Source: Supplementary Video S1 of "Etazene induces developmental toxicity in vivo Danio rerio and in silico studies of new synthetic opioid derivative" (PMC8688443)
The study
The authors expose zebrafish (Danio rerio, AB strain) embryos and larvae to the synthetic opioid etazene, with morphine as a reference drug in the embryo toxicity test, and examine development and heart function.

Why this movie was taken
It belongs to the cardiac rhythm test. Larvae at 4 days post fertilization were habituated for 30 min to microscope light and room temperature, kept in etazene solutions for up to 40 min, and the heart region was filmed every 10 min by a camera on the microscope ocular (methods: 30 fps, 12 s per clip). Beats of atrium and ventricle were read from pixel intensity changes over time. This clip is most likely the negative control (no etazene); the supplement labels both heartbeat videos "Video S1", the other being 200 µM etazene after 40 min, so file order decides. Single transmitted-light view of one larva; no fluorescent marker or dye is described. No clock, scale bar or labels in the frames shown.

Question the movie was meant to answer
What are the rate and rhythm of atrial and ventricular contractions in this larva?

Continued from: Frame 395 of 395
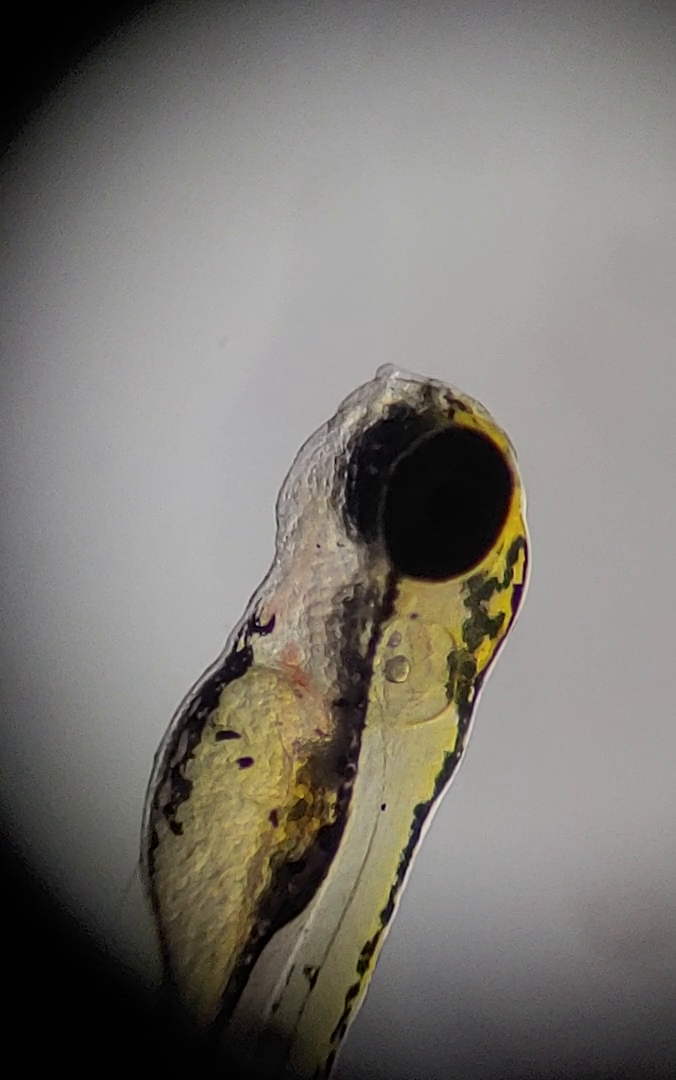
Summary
The larva's heart is a two-chambered pump: venous blood fills the atrium, which fills the ventricle, which ejects toward the gills and body. Haemoglobin tint shows the blood, marking a probable atrium against the yolk and a probable ventricle beside the ventral pigment cells.

From first frame to last, the chambers filled in alternation. In each beat the atrium emptied in under 0.1 s as the ventricle filled; the ventricle then lost its blood over about 0.15 to 0.2 s, while the atrium refilled more slowly from the venous side. About 0.1 s after the ventricle was fullest, a faint tint passed through the tissue ahead of it toward the jaw, which supports forward ejection. Both chambers reached similar fullness throughout, so the heart showed no visible weakening.

The view jumped at frame 377 and swung back over the following frames. The bright field's edge jumped with the larva, so this was a camera knock, not a twitch. Pacemaker firing and atrioventricular conduction were inferred from blood movement, not seen directly.

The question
The movie answers it for this larva. The atrium emptied 29 times and the ventricle filled 29 times, one filling with each emptying. The mean cycle was 13.8 frames (0.46 s), which gives 130 beats per minute for both chambers at 30 fps, or about 143 if all 395 frames span 12 s. Cycles ranged only from 13.6 to 14.0 frames. The rhythm was therefore regular and one-to-one, without pause, dropped beat or visible arrhythmia.

The study's other heartbeat clip gives a clear contrast. There the atrium emptied about every 20.4 frames (88 per minute at 30 fps), but the ventricle completed a full cycle only every 41 frames (44 per minute), a two-to-one pattern of atrioventricular block. Two-to-one block is known in zebrafish embryos with blocked or reduced ERG potassium channels [PMC7838705], and related nitazene opioids are predicted to block human ERG [PMC11649529]. This supports reading the present clip as the control, but one larva per clip cannot establish an etazene effect or its channel. Blood tint also tracks filling better than muscle contraction.

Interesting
1. *Atrial refilling is slower than emptying.* Most of the transfer takes about 0.06 s and the matching part of refilling about 0.2 s, averaged over the clip. This could mean that venous return and atrial relaxation set filling time. Confidence is high for the asymmetry, lower for its cause. High-speed imaging with labelled heart muscle and blood cells, at paced rates, would test it.

2. *Tint along the yolk's front edge never disappears but pulses slightly.* It is strongest as the atrium empties and weakest midway through atrial refilling, by roughly 7% of the atrial swing. A venous pool that builds up behind the contracting atrium and then drains into it would do this; slight regurgitation could too. Confidence is high for the pulse, low for backflow. Tracking labelled red cells across the inlet would separate these.

3. *The cycle length is almost clock-like.* Beat-to-beat variation is under 1% over 13 s. This could mean that autonomic input hardly modulates the pacemaker at this age or at rest. Confidence is high for the regularity, low for the cause. Longer recordings with muscarinic and beta-adrenergic blockers would test it.

4. *The larva makes no visible swimming movement for about 13 s.* The larva in the other clip also stays nearly still, so stillness does not separate the two treatments here. It could be ordinary rest, habituation to light, or restraint by the preparation. Confidence is high for stillness, low for cause. Touch-response tests and longer recordings of coded control and etazene larvae would help.

